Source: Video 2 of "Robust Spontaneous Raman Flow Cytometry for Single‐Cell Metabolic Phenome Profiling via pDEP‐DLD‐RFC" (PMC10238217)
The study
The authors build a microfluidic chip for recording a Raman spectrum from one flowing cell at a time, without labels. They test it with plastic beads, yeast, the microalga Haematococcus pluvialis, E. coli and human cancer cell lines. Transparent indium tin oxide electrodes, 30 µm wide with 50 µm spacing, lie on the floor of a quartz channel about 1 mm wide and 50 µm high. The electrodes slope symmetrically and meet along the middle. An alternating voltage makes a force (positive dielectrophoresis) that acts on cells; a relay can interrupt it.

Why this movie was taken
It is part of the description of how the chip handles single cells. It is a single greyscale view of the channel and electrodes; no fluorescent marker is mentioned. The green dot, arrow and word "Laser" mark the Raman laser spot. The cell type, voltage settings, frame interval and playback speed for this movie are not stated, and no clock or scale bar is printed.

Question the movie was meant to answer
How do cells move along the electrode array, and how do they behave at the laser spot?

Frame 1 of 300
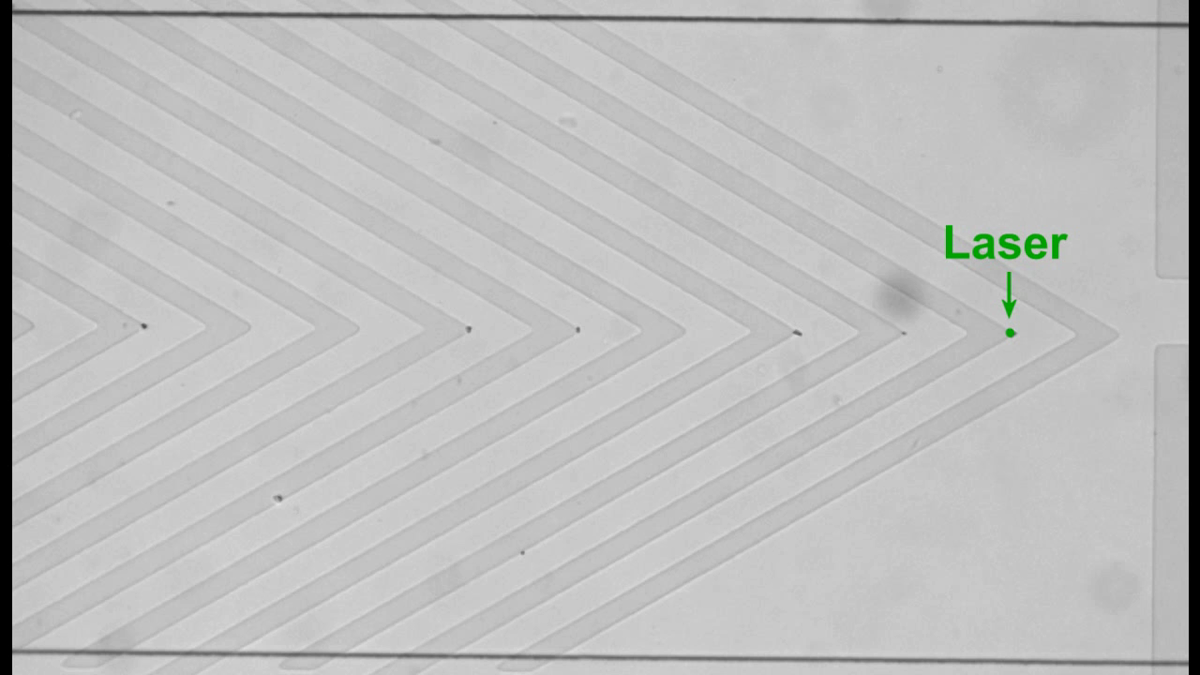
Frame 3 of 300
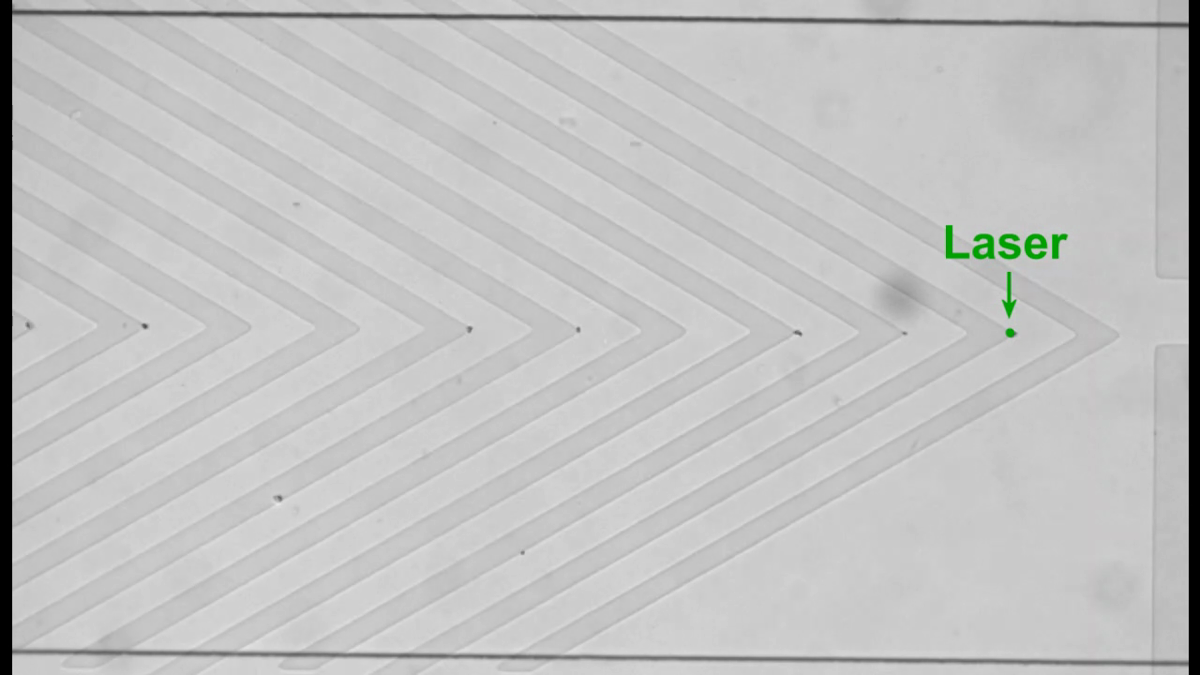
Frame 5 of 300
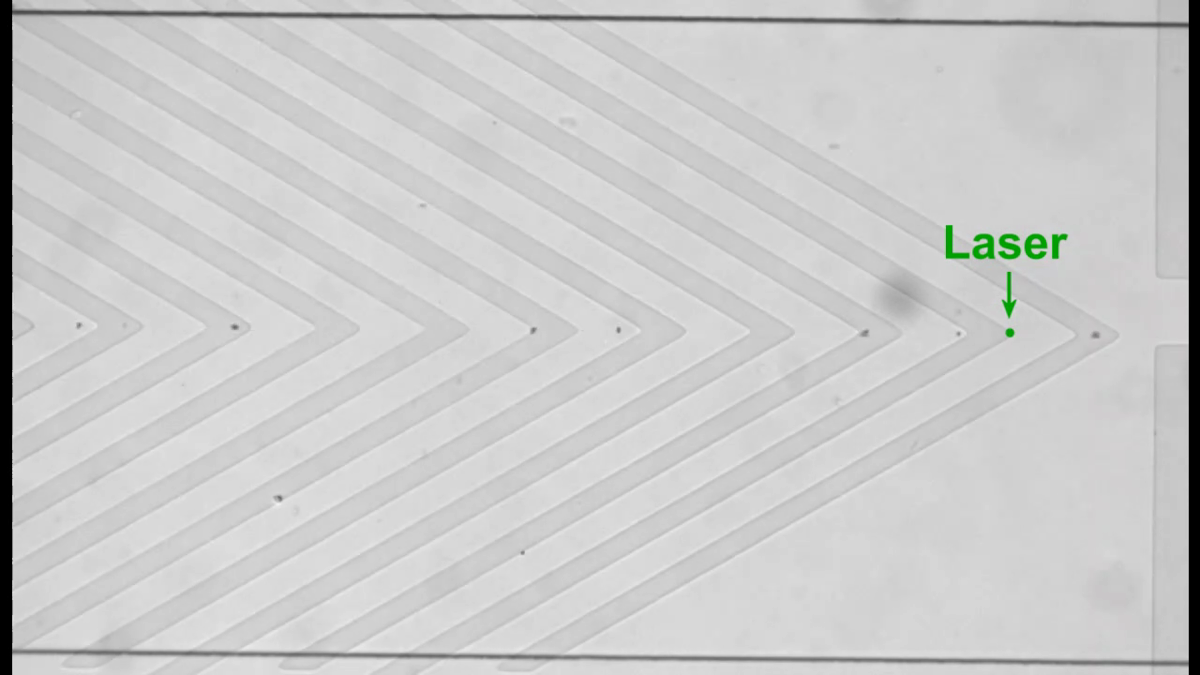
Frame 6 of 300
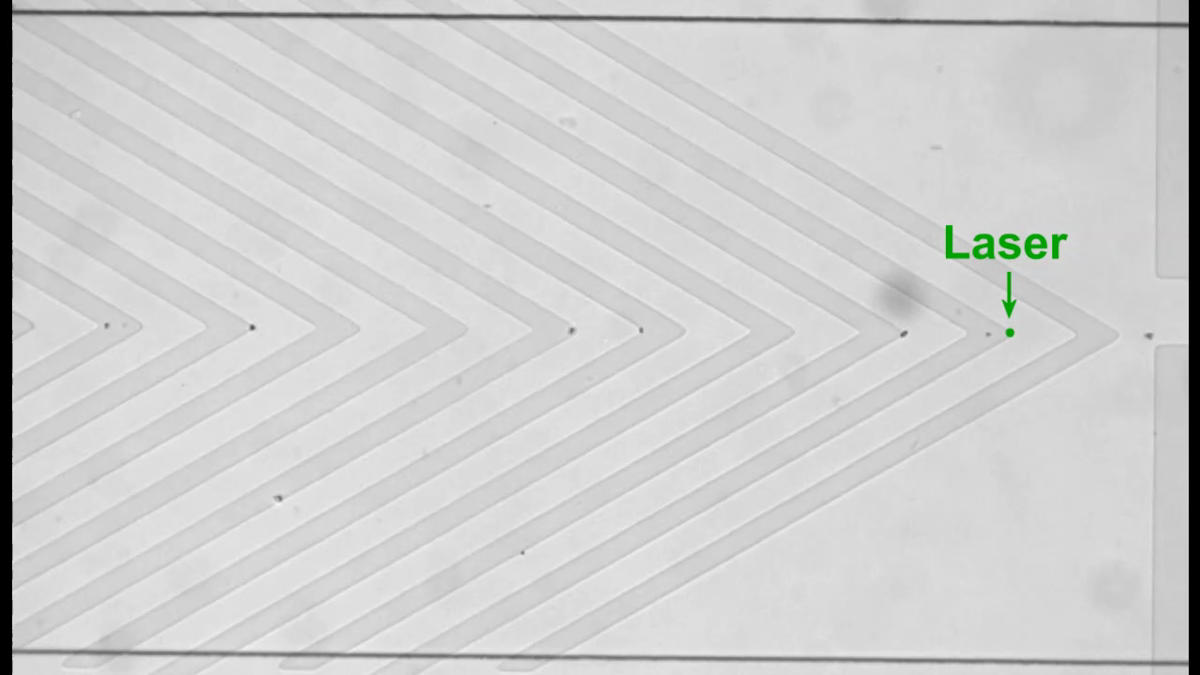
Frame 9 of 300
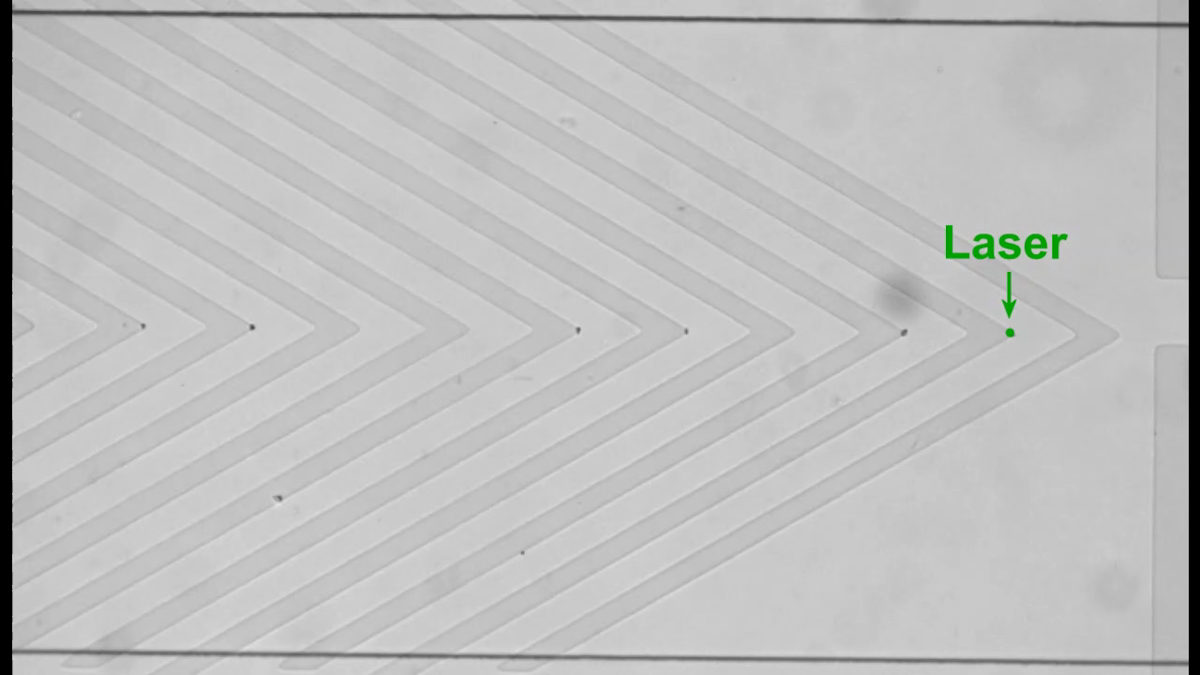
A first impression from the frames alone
The last tip switches from letting cells pass to holding one, without slow drift explaining it. Frames: cells leaving the laser cross the final tip up to about frame 90. A small cell crosses it around frames 46-52 at a nearly steady pace while upstream cells are already held. Two others only slow briefly (around frames 58 and 90). A cell drifting at a similar pace reaches the same tip by frame 103 and is still there at frame 106. My summary records many later cells held there. Known: the outermost electrode has a neighbour on one side only, so its trap should be weaker. Inference: either this cell polarises more strongly or rides lower, or voltage, medium conductivity or flow changed between frames 90 and 102. If conditions were constant, the marginal last trap would sort cells by electrical properties.

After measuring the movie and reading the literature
Last electrode tip begins to hold cells midway
In one movie, six of six cells slipped past the last electrode tip before frame 97, while seven of seven first arrivals in later regular cycles were held there; a weak end trap combined with slowing flow is the likeliest but untested cause.

The cause cannot be tested here: there is no log of flow or voltage and no bead control. What follows separates what is seen from what is inferred.

Cells in this chip hop from electrode tip to electrode tip. A field holds them; about every 10-11 frames a relay cuts it, held cells leave together, and they are caught one tip further on. The finding concerns the final tip, beyond the laser.

The observation is real. Before frame 97, six of six cells crossed that tip, three after slowing there. One hardly slowed, although upstream cells were already held. From frame 102, seven of seven first arrivals in regular cycles were held; four of the seven had no second cell at the tip during the regular hold. Fisher p is 0.0006, but I chose the dividing frame after looking. Meanwhile eight interior tips were occupied after release 78 of 78 times, and the laser tip 11 of 12, its one miss being masked by the green dot. Irregular stretches, which include both holds and passes, were left out.

The first reader suggested cell differences or changed conditions. The ordering, six passes then seven holds, favours conditions. Flow is one candidate. Midline cells slowed from 23.5 to 19.2 px/frame across frame 97, one small cell slowed over successive hops, and passers approached faster than held cells (p = 0.045). Held cells also sat slightly further upstream later, which less drag or a stronger field would produce.

Several measurements go against flow as sole cause. The strong fall in off-axis speed that I first found used hand-picked fast cells; with all 13 tracks it is not significant (p = 0.45). Midline speed just before and just after the switch does not differ significantly (p = 0.15). One cell passed at 20 px/frame, while others at 22 and 36 were held. I therefore put a weak end trap plus falling flow at about 45%, a rise in field at that tip at 28%, and cell differences at 19%. That the end tip is weaker is inferred from the layout.

When two cells met at the tip, one left in three of four cases.

The source passages, Figures 1, 2 and S2 do not discuss the last tip. The nearest paper opened, PMC9333130, already shows that holding depends on force exceeding drag and releases beads by raising flow. What remains is one switch in one recording: useful to chip operators, not new biology.

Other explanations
(1) Field at the last tip rose between about frames 90 and 102 (voltage or contact), about 28%. For: abrupt switch; slow passer and faster held cell; upstream shift of held cells fits. Against: no direct sign; cannot be tested without a voltage log. May act with falling flow.
(2) Cell differences (polarisability, height), about 19%. For: the slow passer and two faster held cells. Against: outcomes are ordered in time, 6 passes then 7 holds; apparent areas overlap (passers 19-58 px, held about 17-39). Height and polarisability not measurable here.
(3) Field off during early crossings, about 3%. Against: upstream cells already held when the frame-44 and frame-55 cells cross.
(4) Splice, drift or frame-rate change, about 2%. Against: held cells stay in place across frames 95-97, shift at most 0.1 px, steady release period.
(5) Medium change or fouling, about 3%; no debris visible at the tip before frame 102 in the crops viewed.

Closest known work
PMC9333130 (opened in passages), nearest known: a dielectrophoretic trap holds when its force balances drag; trap strength is measured by raising flow until a bead is released. Same: flow threshold for holding. Differs: negative dielectrophoresis, deliberate flow ramp, beads. Left as new: only that one chip's end tip changed from 0 of 6 held to 7 of 7 held during a recording while interior tips kept holding.
PMC10238217 (opened): source of the movie; does not analyse the last tip in the passages read.
PMC6628019 and PMC11674913 (not opened, abstract openings only): leads on electrode-array immobilisation and dielectric imaging cytometry.

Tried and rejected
First kymograph used the wrong rows (y 370-415) and caught only off-axis cells; redone at y 318-348. Apparent size as predictor: overlaps. Relay phase: rejected for the crossings checked. Image drift and release-period change: rejected. Corrected on review: the hand-picked off-axis slowing did not survive use of all tracks; my statement that approach speed does not predict outcome was too strong, since groups differ at p = 0.045 with overlap; "lone" arrivals are now "first arrivals". Movie 1 cannot serve as control.

